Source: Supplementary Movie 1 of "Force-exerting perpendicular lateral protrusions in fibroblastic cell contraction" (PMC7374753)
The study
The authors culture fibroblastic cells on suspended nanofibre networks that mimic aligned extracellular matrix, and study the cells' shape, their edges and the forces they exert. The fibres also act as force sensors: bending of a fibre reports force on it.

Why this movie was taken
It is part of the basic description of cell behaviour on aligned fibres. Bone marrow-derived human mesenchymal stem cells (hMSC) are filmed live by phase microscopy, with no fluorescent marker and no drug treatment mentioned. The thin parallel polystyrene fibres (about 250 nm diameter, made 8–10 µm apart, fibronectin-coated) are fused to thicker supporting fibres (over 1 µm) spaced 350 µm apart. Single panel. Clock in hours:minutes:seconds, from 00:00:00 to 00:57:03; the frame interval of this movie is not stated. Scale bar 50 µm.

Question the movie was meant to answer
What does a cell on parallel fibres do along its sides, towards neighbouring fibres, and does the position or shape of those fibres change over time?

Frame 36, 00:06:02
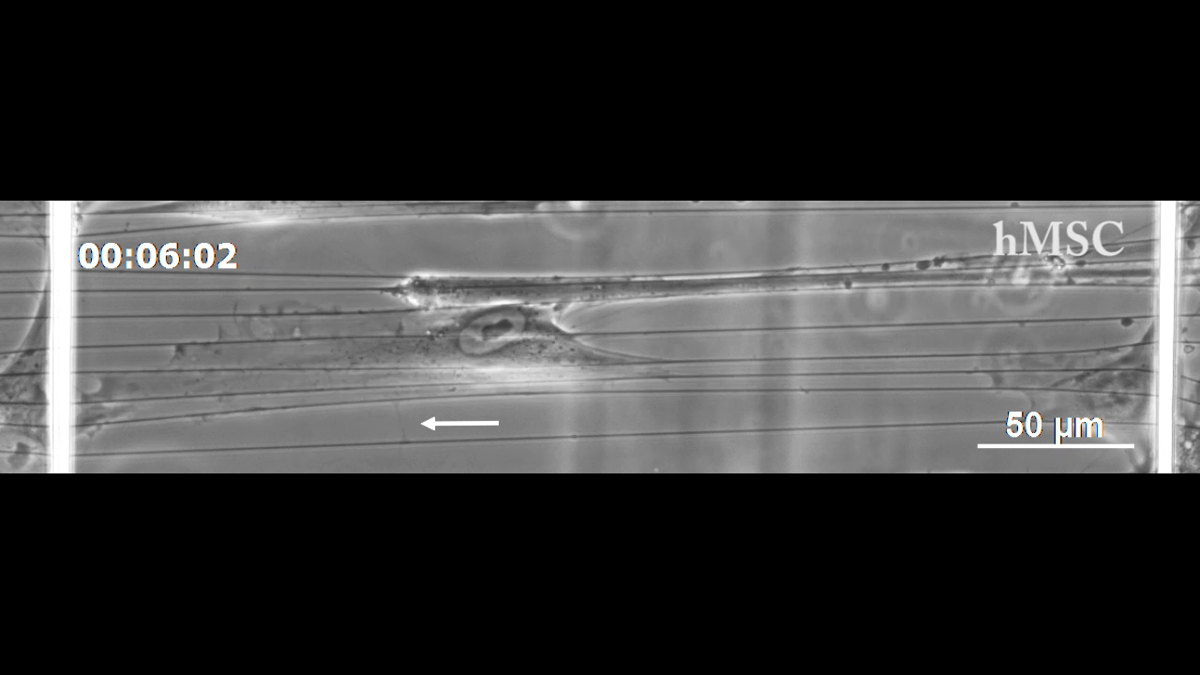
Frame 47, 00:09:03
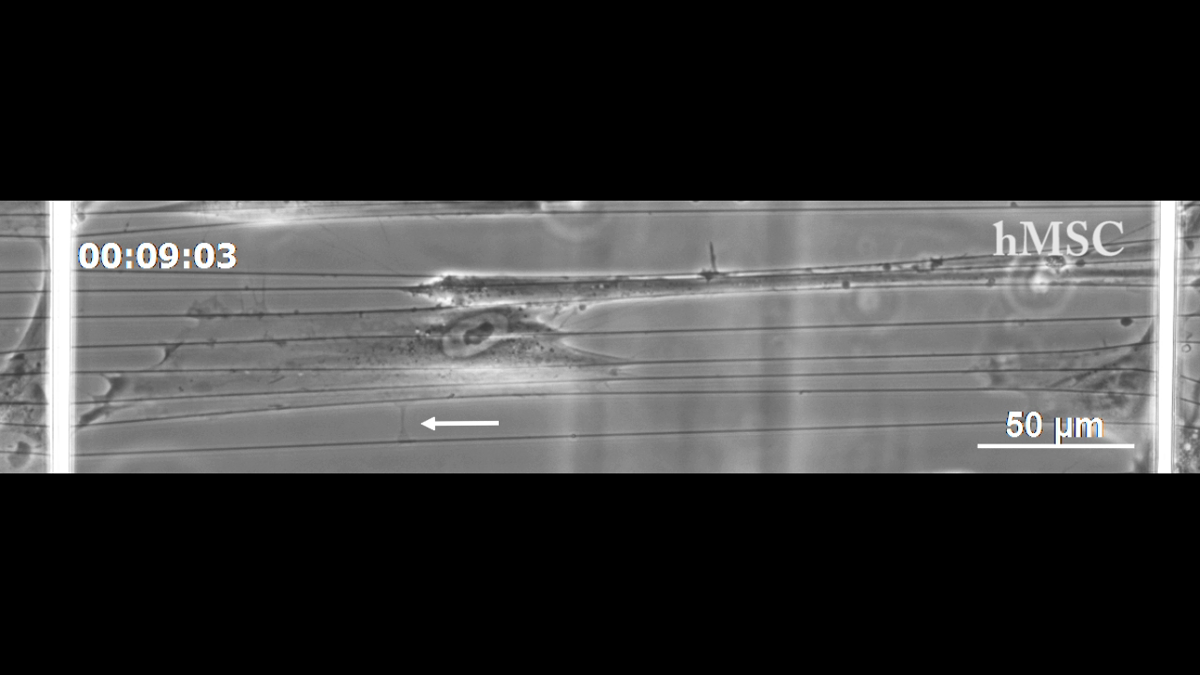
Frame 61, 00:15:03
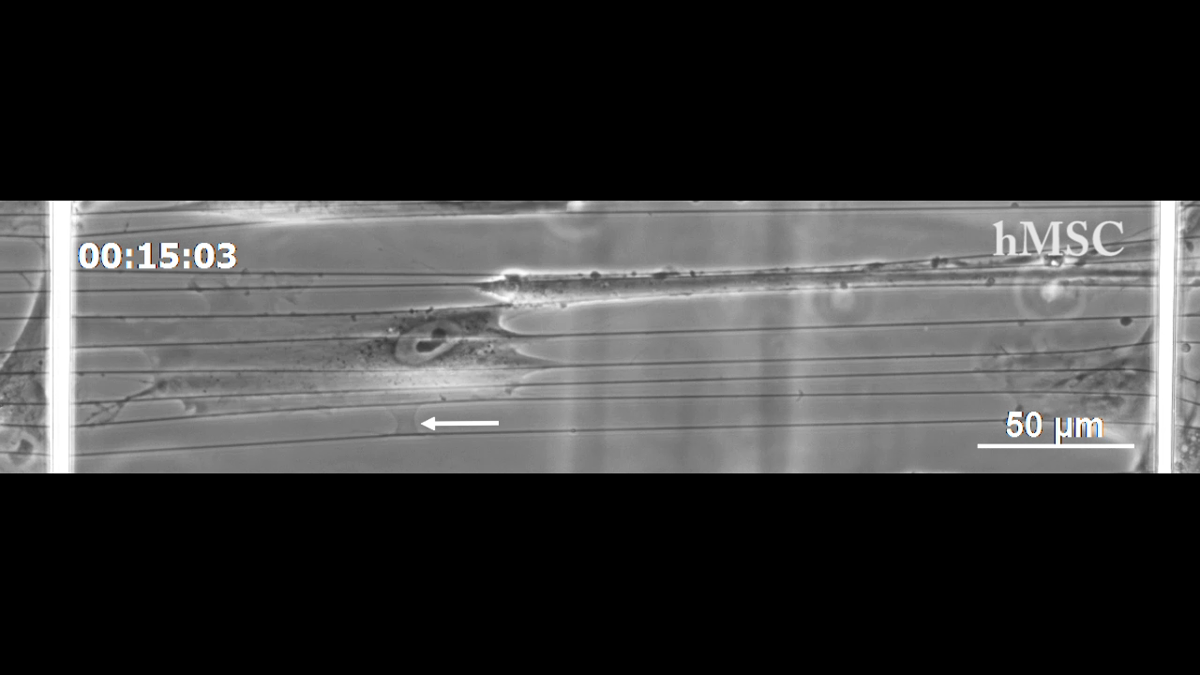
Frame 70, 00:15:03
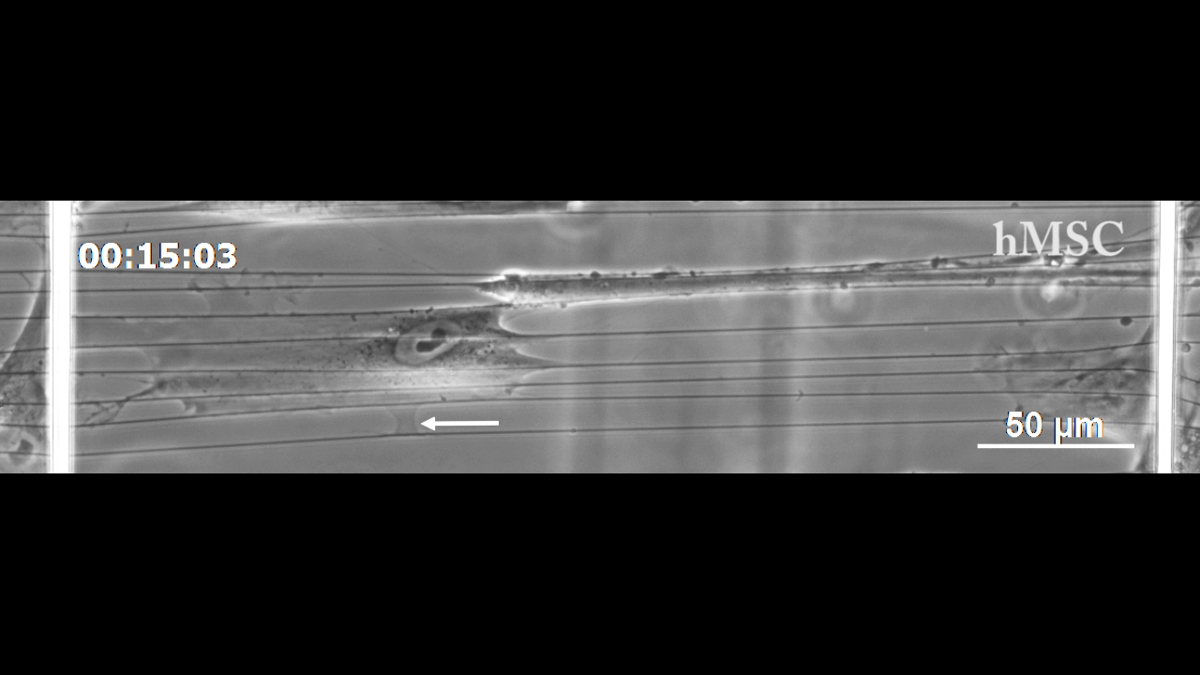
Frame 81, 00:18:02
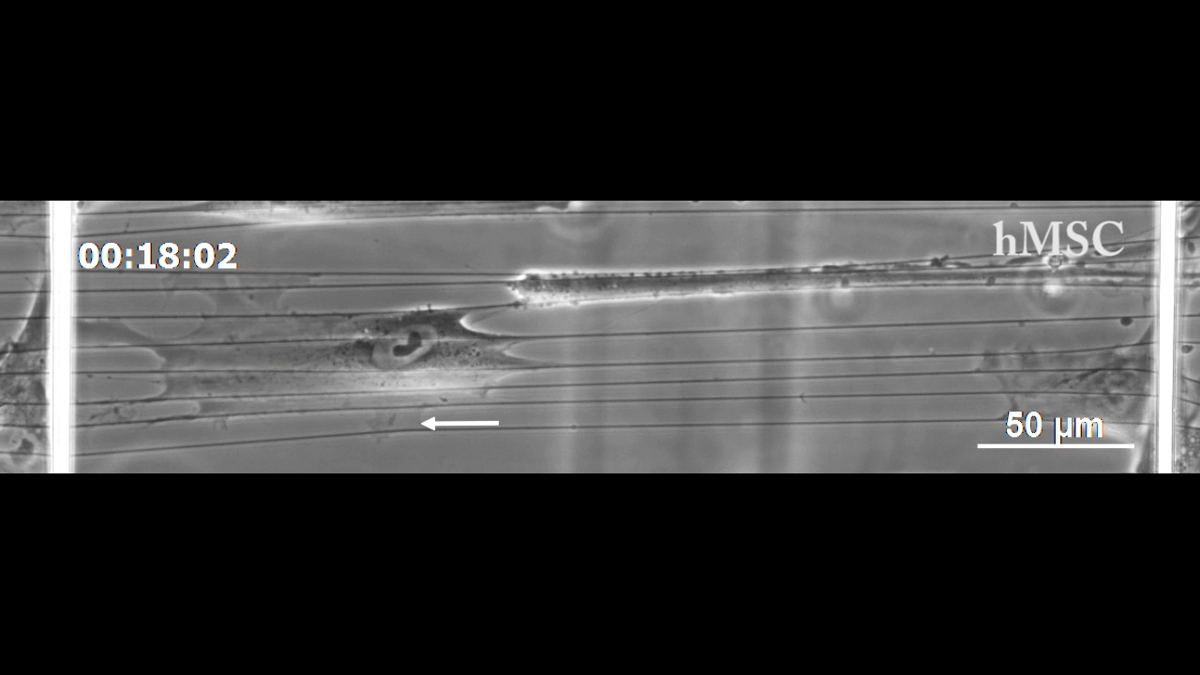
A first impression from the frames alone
Fibre bend follows span width during growth, shrinkage and replacement, and levels off for wide sheets. My measurements: a single thread gives no clear bend and a reinforced bridge about 0.5 µm. A 6 µm band gives 2.4 µm, a 15 µm span 3.7 µm and a 20–25 µm sheet about 4 µm. When the sheet pinches back to 7–9 µm the bend returns to 2.4 µm, close to the value at similar width during growth. The second span, 4–5 µm wide, gives 1.1–1.2 µm. Growing, shrinking and new spans thus fall near one saturating curve, and the fibre recoils almost fully on release. Inference: force may depend on current span geometry (adhesion length or contractile edge) rather than on span age. Fibre stiffening at larger bends could also explain the levelling. Few points, one cell.

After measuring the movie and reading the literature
Cell bridge's pull on fibre follows its width
In one filmed cell, a sheet stretched between two thin fibres pulled harder as it widened and less as it narrowed, with nearly the same pull at similar width both ways, and a sheet over four times wider pulled only about twice as hard.

A migrating human stem cell reaches sideways to a free fibre, first with a thread, then a bridge, then a sheet. The movie's 233 frames contain only 20 different images, three minutes apart, so everything rests on one cell, one fibre, two spans and eleven images. No replicate, inhibitor or imposed width is available: cause and mechanism are untested.

I traced the free fibre in each image. It forms two nearly straight arms meeting at the span, as a tensioned string should. It bends 0.4 µm under the early bridge, about 4.5 µm under the 26 µm sheet at 21 min, 2.4 µm as the sheet pinches to about 6 µm, and recoils fully after release. The first reader's core account is real.

Two corrections matter. First, bend is not force: the second span sits nearer a support, where the string is stiffer. At 5.8 µm width it bends the fibre 1.08 µm, against 2.62 µm for the first span, so in raw bend it misses the curve. The kink angle, which equals force over tension, does not depend on position. In that measure the three second-span images give 0.84-1.27 times the growth curve, and the three shrinking images 0.91-1.03 times. Second, the curve bends over but has not levelled: the widest images have the largest kinks. A 4.4-fold wider sheet pulls about 1.8-2.5 times as hard over a range of assumed tension and modulus. Stretch-stiffening can matter if tension is low.

Evidence against: one of three shrinking images falls below the growth curve by more than width-reading error; the second span widened once while its kink fell slightly; widths were read by eye, unblinded; and the growth branch has only five points.

Current width predicts kink better than age or distance to the nucleus, but nucleus distance also correlates at -0.84. Width, gap and the passing cell body change together, and a stronger pull could itself widen the sheet. That the two curved edges carry most load is inference.

The source paper already reports that force rises with mid-span width, with a sharp rise beyond 10 µm, in a pooled scatter from 25 protrusions. Fig. 1 shows growth only. I found no growth-against-shrinkage or successive-span comparison. None of five other movies offered a repeat. Searches found no closer test, judged from openings only.

Verdict: the width-force rule is known. Its near-reversibility within one cell is a modest addition needing many cells, faster imaging and known fibre tension.

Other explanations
1. Passing cell body: the bend peaks as the nucleus passes the span. |Nucleus-to-span distance| (positions by eye) correlates with kink at -0.84, against 0.99 for log width, a strong rival correlation. But at 48 px the kink is 18 mrad growing and 40 mrad shrinking, and the second span reaches 33-34 mrad at 57-69 px, so distance alone fails. It may still drive width. About 20%.
2. Reverse cause: pulling narrows the gap (43 to 19 px) and lets the sheet widen. Not separable here. About 20%.
3. Fibre stretch-stiffening makes the sublinear rise. Calculated strain at most 4.9e-4; for assumed tensions 87-1000 nN and moduli 1-3 GPa the exponent above 4 µm stays 0.40-0.64. Contributes at low tension; unlikely to be all of it. It cannot create the growth/shrinkage match on one fibre. About 15% as main cause of the curvature.
4. Age or maturation sets force: disfavoured, as the kink falls at 24-30 min while age rises. A small age effect (the 9% deficit at 27 min) remains possible. About 5%.
5. Drift or display artefact: mostly within 0.5 µm against 4.5 µm. About 2%.

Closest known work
PMC7374753 (opened; source paper, and the only paper I opened): same system and same force-against-width relation. What is left as new: growth against shrinkage, and a replacement span, on one fibre of one cell. PMC12557527 (not opened; abstract opening): forces at single-fibre scale on suspended fibre arrays; related method. PMC2581916 (not opened): edge velocity and traction during spreading on a surface; different geometry. PMC4309897 (not opened): contractile edge cables over non-adherent gaps in epithelium; related edge-tension idea, multicellular. None of 7 searches returned such a test, judged from titles and openings only. That traction generally scales with spread area or geometry is established knowledge (from memory, not tested).

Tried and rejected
Raw deflection as a force proxy: rejected, since compliance differs between span positions. First ridge tracer crashed; replaced by a minimum-cost path, checked by overlay; data right of x = 960 px (scale bar, another cell) dropped. Two-kink fits to locate sheet edges were unstable, so width was read by eye from straightened gap images. The last part of the a check script failed (no figure); its analysis was redone in a check. Power-law extrapolation from growth alone predicts the second span and the narrow shrinking sheet too low (24.7 against 36.7 mrad at 5.8 µm), so interpolation was used; the match depends on that choice, since the growth branch has only 5 points. Absolute force not claimed. The 3-6 min reference is slightly loaded by the thread, so absolute kinks were used for the comparison. The idea that published scatter comes from between-cell differences was dropped as untested.

